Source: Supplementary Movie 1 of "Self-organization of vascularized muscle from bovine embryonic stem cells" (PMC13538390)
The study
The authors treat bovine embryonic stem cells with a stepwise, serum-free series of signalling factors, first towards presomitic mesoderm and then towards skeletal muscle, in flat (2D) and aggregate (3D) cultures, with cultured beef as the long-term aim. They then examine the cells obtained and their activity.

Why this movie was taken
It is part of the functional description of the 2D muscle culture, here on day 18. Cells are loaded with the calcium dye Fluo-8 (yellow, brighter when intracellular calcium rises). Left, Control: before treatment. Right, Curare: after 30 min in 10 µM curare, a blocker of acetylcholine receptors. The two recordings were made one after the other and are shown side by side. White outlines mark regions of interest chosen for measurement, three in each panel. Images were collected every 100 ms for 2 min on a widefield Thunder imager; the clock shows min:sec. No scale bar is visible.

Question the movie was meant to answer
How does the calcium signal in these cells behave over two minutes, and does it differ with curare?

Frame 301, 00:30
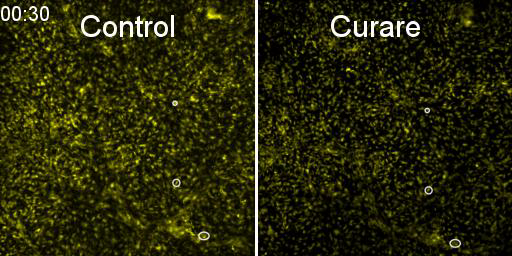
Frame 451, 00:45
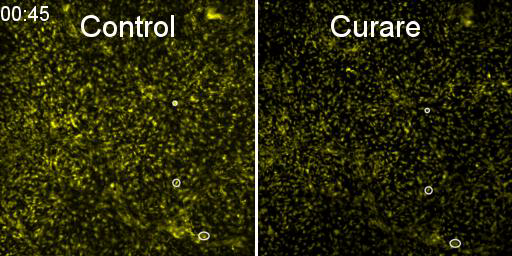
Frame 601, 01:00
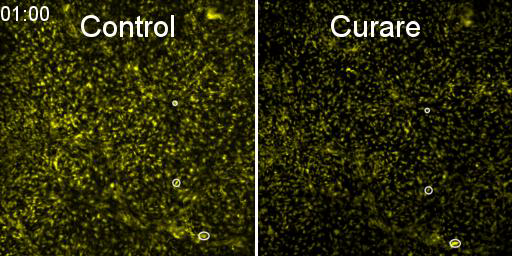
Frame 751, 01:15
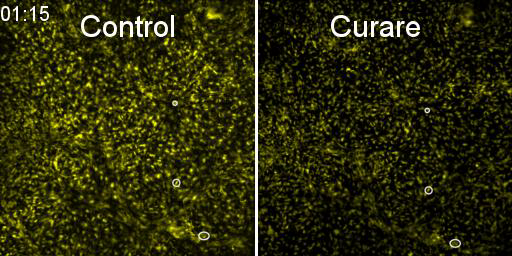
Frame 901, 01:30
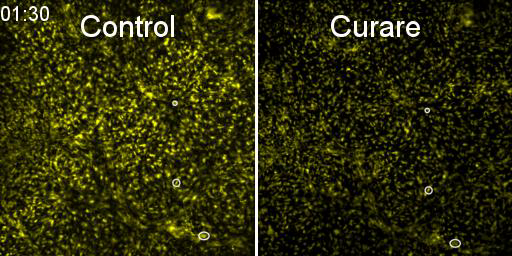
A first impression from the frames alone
Two distant outlined cells step up at nearly the same moments. The notes timed the middle cell's upward steps at about 52, 55 and 59 s. They timed the lowest cell's bursts independently at about 51.4, 55 and 58.8 s. The middle cell's 38 s jump also falls inside the lowest cell's 36.4-39 s burst. Activity was described as mostly asynchronous, so this may be a hidden episode of shared drive. One possible cause is a common cholinergic or neuronal input that reaches both cells: the middle cell would integrate it as a staircase while the lowest cell spikes. Under curare the middle cell makes no transients, which fits but does not prove this. The match is not constant, because the 13.6 s jump and the 67 s rise have no matching burst. Chance is a serious alternative since the lowest cell fires often.

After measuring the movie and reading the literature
Two cells' matching steps look like coincidence
In a cow muscle culture, one cell's five sudden calcium jumps fall close in time to a distant cell's bursts in only two cases, so a shared drive is not supported, although five events are too few to rule it out.

What cannot be shown comes first. Five middle-cell jumps in one field cannot exclude partial coupling: if only two or three were driven by a shared input, my test would detect it 28% or 65% of the time. The other movies are z-stacks, no cell was stained, and the Fig. 2 image could not be opened.

The events themselves are real. The middle cell stays flat, jumps within 0.2 s at 13.5, 37.8, 52.2, 55.1 and 58.7 s, and decays slowly, so close jumps build a staircase. The lowest cell fires 19 bursts. Light level and local position do not change at the jumps.

The reported match is only partly there. Lags to the nearest burst are -1.82, +1.60, +1.02, +0.28 and +0.10 s: two of five within 0.3 s. At 52.2 s the lowest cell is already falling. Sixteen of 19 bursts have no jump within 1.1 s. The traces do not correlate (r = 0.03, p = 0.66 within ±1 s), while two spots next to the lowest cell follow it at r = 0.88 and 0.95. Averaged over 18 bursts, the middle cell does not respond (median -0.02, p = 0.29), though two bursts coincide with clear rises.

Some measurements go against chance. Circular shift of the mean lag gives p = 0.025, gap shuffling 0.04, and the three picked jumps alone 0.012. The pair and window were chosen by eye, and local jitter, which respects changing burst rate, gives 0.11. A comparison with the separately filmed curare cell, where coupling is impossible, gave p = 0.013. That shows such values can arise without coupling, but it vanishes when only large bursts are counted (p = 0.37), and only 1 of 10 cross-recording pairs is significant. It is supportive, not decisive.

The cholinergic reading is untested. The middle outline loses its jumps under curare (largest 0.2 s step 4.0 versus 36.1 levels), which fits; the lowest outline keeps bursting, which does not favour it. Each is one cell.

The paper reports varied calcium behaviour and fewer peaks with curare, significant in two of five experiments. No pairwise timing was found in the text or peer-review pages read. The nearest paper, PMC10730704, shows drive by stimulating neurons with light and blocking with curare; nothing comparable exists here.

Verdict (inferred): chance overlap, about 83%. A brief two-event shared input remains possible but unsupported. Recording many pairs at once, or stimulating neurons, would settle it.

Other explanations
1. Brief shared input at 54-59 s, neuronal or other (about 9%). For: lags 0.28 and 0.10 s; p = 0.012-0.04 in some tests. Against: two events; the 52.2 s jump comes 1.0 s late, as the burst falls. Power for two locked jumps is 28%, so this stays open.
2. Shared cholinergic input throughout (about 4%). For: neurons lie among fibres and curare lowers counts overall; the middle outline loses its jumps under curare (largest 0.2 s step 4.0 versus 36.1 levels). Against: three of five lags exceed 1 s with both signs, and the lowest outline still bursts under curare (1 of 1).
3. Electrical coupling or branches of one muscle cell (about 2%). Precedent in PMC5095645; same timing evidence against, and no connecting structure was seen.
4. Illumination, motion or encoding artefact (under 2%). Against: flat field, no shift; jumps confined to one elongated body with a thin extension.
5. Scattered light from the lowest cell (under 1%). Against: bursts give no average change in the middle cell, and the two largest jumps lack a burst onset within 1.5 s.

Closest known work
Nearest: PMC10730704 (opened, passages): human self-organising neuromuscular culture, also Fluo-8 and 10 µM curare. Same assay. It differs in showing drive directly: light-stimulated neurons give synchronous contraction, and curare abolishes muscle but not neuronal calcium. Nothing new is left here beyond two close onsets in a bovine culture.
PMC5095645 (opened, passages): cultured rat myotubes fire in apparent synchrony, attributed to electrical coupling or branches; electrodes, millisecond timing.
PMC4672046 (opened, passages): human neurons and myotubes from one source, calcium signals; no between-cell timing in passages read.
PMC8346474 (opened, passages): curare-sensitive contraction in sensorimotor organoids.
PMC3423071 (opened, passages): coincidences must be tested against chance, by jitter; the logic of my tests.

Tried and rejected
Field search for followers: all 10 pixels matching at least 4 of 5 jumps lie in the middle cell; shifted nulls gave none. This is weak, because only 5 control sites have three or more fast events: the middle cell, the lowest cell and its two neighbours, and one unrelated site. That site, (25,196), has p = 0.69 by shift; its jitter value is meaningless because its lags exceed 20 s.
Candidate (137,231), r = 0.36, p = 0.018, rests on one slow rise near 14 s: rejected. Top outlined cell rises near 37.6 s but not at the other four jumps (p = 0.095): rejected.
My earlier description of the cross-recording match as decisive is withdrawn: it is one pair, depends on small bumps, and 1 of 10 such pairs is significant.
Alternate frames only; lags above 1 s are unaffected.

